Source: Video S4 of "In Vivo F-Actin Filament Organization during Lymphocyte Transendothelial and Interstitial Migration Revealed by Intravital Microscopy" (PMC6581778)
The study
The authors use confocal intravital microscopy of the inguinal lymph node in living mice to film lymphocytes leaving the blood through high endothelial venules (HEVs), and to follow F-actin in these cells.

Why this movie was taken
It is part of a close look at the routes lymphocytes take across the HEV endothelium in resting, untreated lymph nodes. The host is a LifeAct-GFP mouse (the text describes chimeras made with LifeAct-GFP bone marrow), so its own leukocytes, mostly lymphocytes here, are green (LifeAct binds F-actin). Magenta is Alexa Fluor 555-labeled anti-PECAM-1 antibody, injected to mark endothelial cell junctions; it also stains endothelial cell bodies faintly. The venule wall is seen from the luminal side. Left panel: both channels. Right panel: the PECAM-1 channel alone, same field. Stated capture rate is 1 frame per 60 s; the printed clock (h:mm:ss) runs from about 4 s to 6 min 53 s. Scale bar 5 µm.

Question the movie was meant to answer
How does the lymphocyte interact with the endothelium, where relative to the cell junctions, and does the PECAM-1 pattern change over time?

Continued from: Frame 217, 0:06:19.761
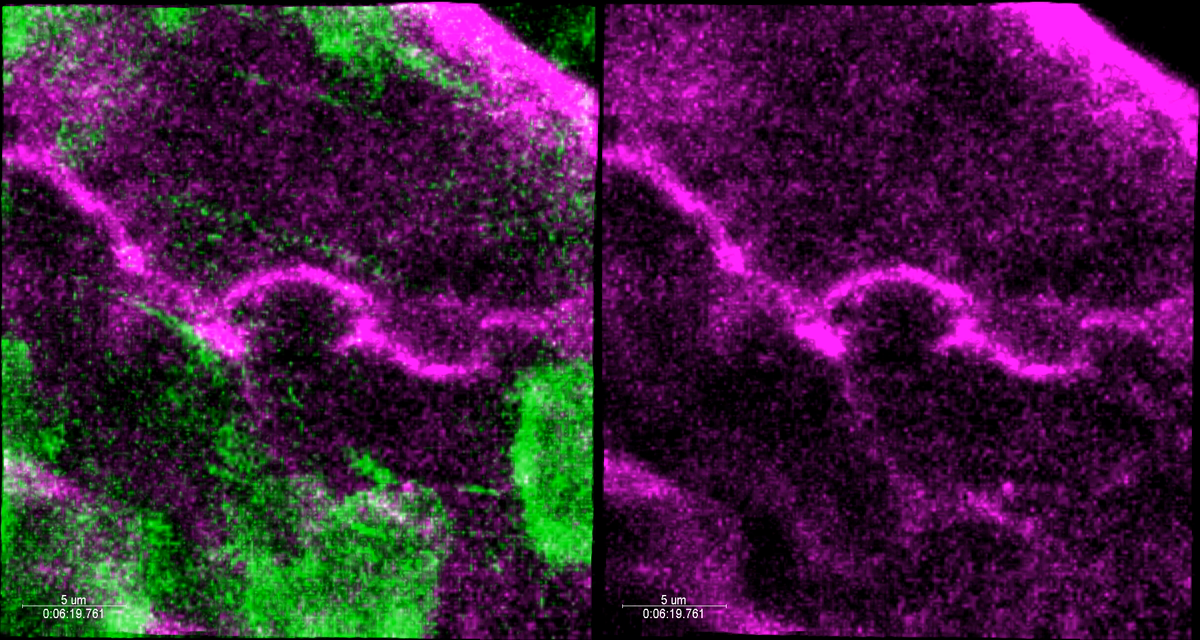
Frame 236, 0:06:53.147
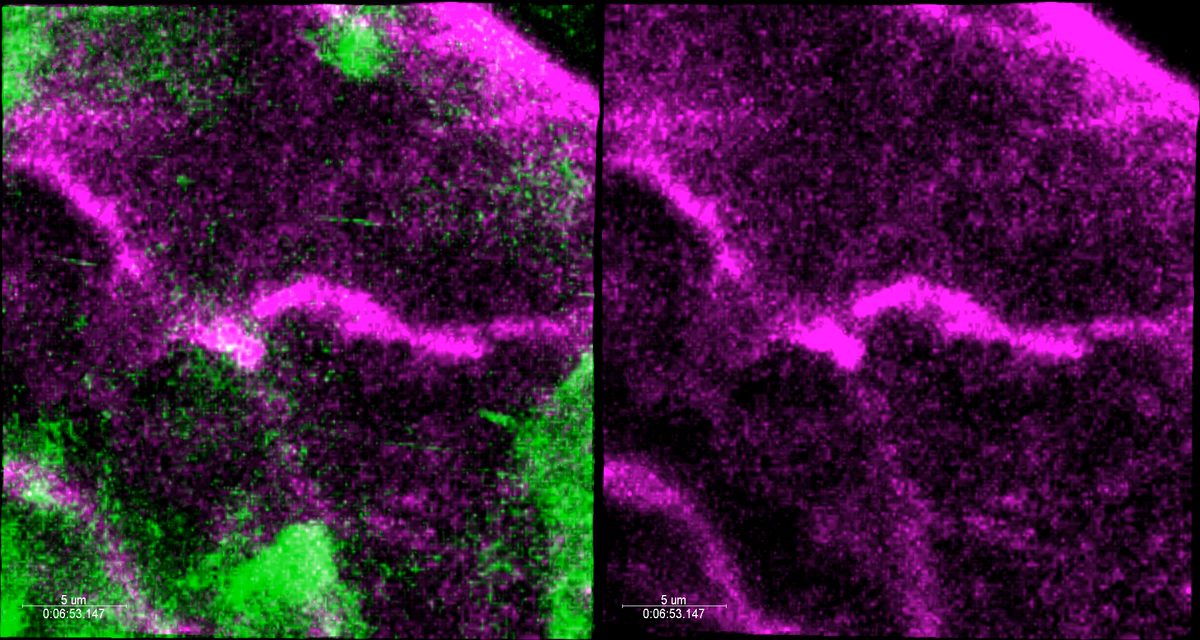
The endothelial border is relaxing from its second bend. The PECAM-1 arch has dropped to a bow of about 1.5–2 µm and thickened, its inturned far foot has merged into the border, and the next segment is nearly rejoined. The junctional membranes have probably tilted back into overlap as whatever pressed there moved on. Borders elsewhere also look different, so a depth shift could contribute.

Repair is not complete. A gap of about 1 µm separates the arch from the node, and the border on the node's other side has become weak over 3–4 µm. LifeAct now overlaps the node, perhaps a new lymphocyte contact or the earlier cell above or below it. The branch descending from the node is easier to follow, strengthening the case for a three-cell corner.

Overall, a lymphocyte engaged the border beside this corner and at 2:30 sat partway into a PECAM-1-lined cleft, and PECAM-1 arched and resettled repeatedly. This favours a route between endothelial cells, but no scan shows a closed PECAM-1 ring or the lymphocyte emerging on the tissue side.

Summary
In an HEV, blood lymphocytes arrest on and crawl over the endothelium; other work shows they then cross between cells, the largely favoured route, or through one (PMC8487881). Here LifeAct reports F-actin in host leukocytes, and PECAM-1 marks endothelial borders that can bend and resettle. The movie holds twelve scans about 38 s apart. At 0:04 the central border carried no clearly engaged lymphocyte. By 0:41 a ring-shaped lymphocyte touched it; at 1:15–1:27 a LifeAct patch, probably the same cell, overlapped its broad stretch. At 1:52 an F-actin cap lay over the border, with the body in a PECAM-1-poor recess. By 2:30 PECAM-1 had sharpened into a steep arch around the body, and an F-actin-rich extension reached 3–4 µm past its flank. At 3:07 the body had left and the border relaxed, leaving a LifeAct foothold at the flank that was smaller at 3:45 and gone by 4:22. PECAM-1 was nearly continuous at 5:00. The border was bent again by 5:38 and sharply arched at 6:15, without a LifeAct-positive cell inside, and was relaxing at 6:53.

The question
The movie answers this largely. The lymphocyte engages the endothelium at a border, beside a probable three-cell corner: LifeAct overlaps the broad PECAM-1 stretch at 1:15–1:27, and PECAM-1 bends around the cell at 1:52 and 2:30. The authors' rotated three-dimensional view of the 2:30 moment shows the body between PECAM-1 walls several micrometres deep, with its rounded end bulging into the lumen. The PECAM-1 pattern clearly changes: arching, relaxing with a LifeAct foothold (3:07, 3:45), condensing (4:22, 4:56), becoming nearly continuous (5:00), then arching again (5:38, 6:15) and relaxing (6:53). This favours a route between endothelial cells. From recess to lost foothold took at most about 3 min, compatible with crossing times of 1.5 ± 0.9 min for T cells and 3.0 ± 2.2 min for B cells in other HEVs (PMC9715433). Completed crossing is not shown: PECAM-1 never forms a closed ring, although a companion movie from the same study shows one around another lymphocyte; emergence on the tissue side is not seen; cell identity between scans is inferred; and detachment into the lumen would also fit. The second arch without a visible cell shows that arching alone is not proof of passage.

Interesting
1. The endothelium arches twice at one place, in the same patchy-then-crisp sequence, the second time around no LifeAct-positive cell (5:38, 6:15). Other HEVs have shared crossing hot spots (PMC9715433), so an unlabelled leukocyte may be reusing this corner, or a scalloped junction may have shifted in height. Confidence in a reused site is low. Test: label all leukocytes with anti-CD45, take fast z-stacks, and map repeated crossings.

2. PECAM-1 changes from a broad band to a thin arch and back within one or two scans (1:52–3:07). At 2:30 the rotated view shows the arch as a tall wall, so membranes standing up and then tilting again could explain this without new PECAM-1, though recruitment remains possible. I am confident of the change, moderately of tilting. Test: measure total junctional PECAM-1 in unsaturated z-stacks, alongside VE-cadherin and an endothelial membrane marker.

3. A leukocyte at the field edge carries a PECAM-1-rich cap (1:15–1:27). It could be a PECAM-1 contact with endothelium, or antibody bound to the leukocyte's own PECAM-1. Confidence in either is low. Test: compare PECAM-1-deficient leukocytes in wild-type hosts with the reverse, using non-blocking Fab fragments.

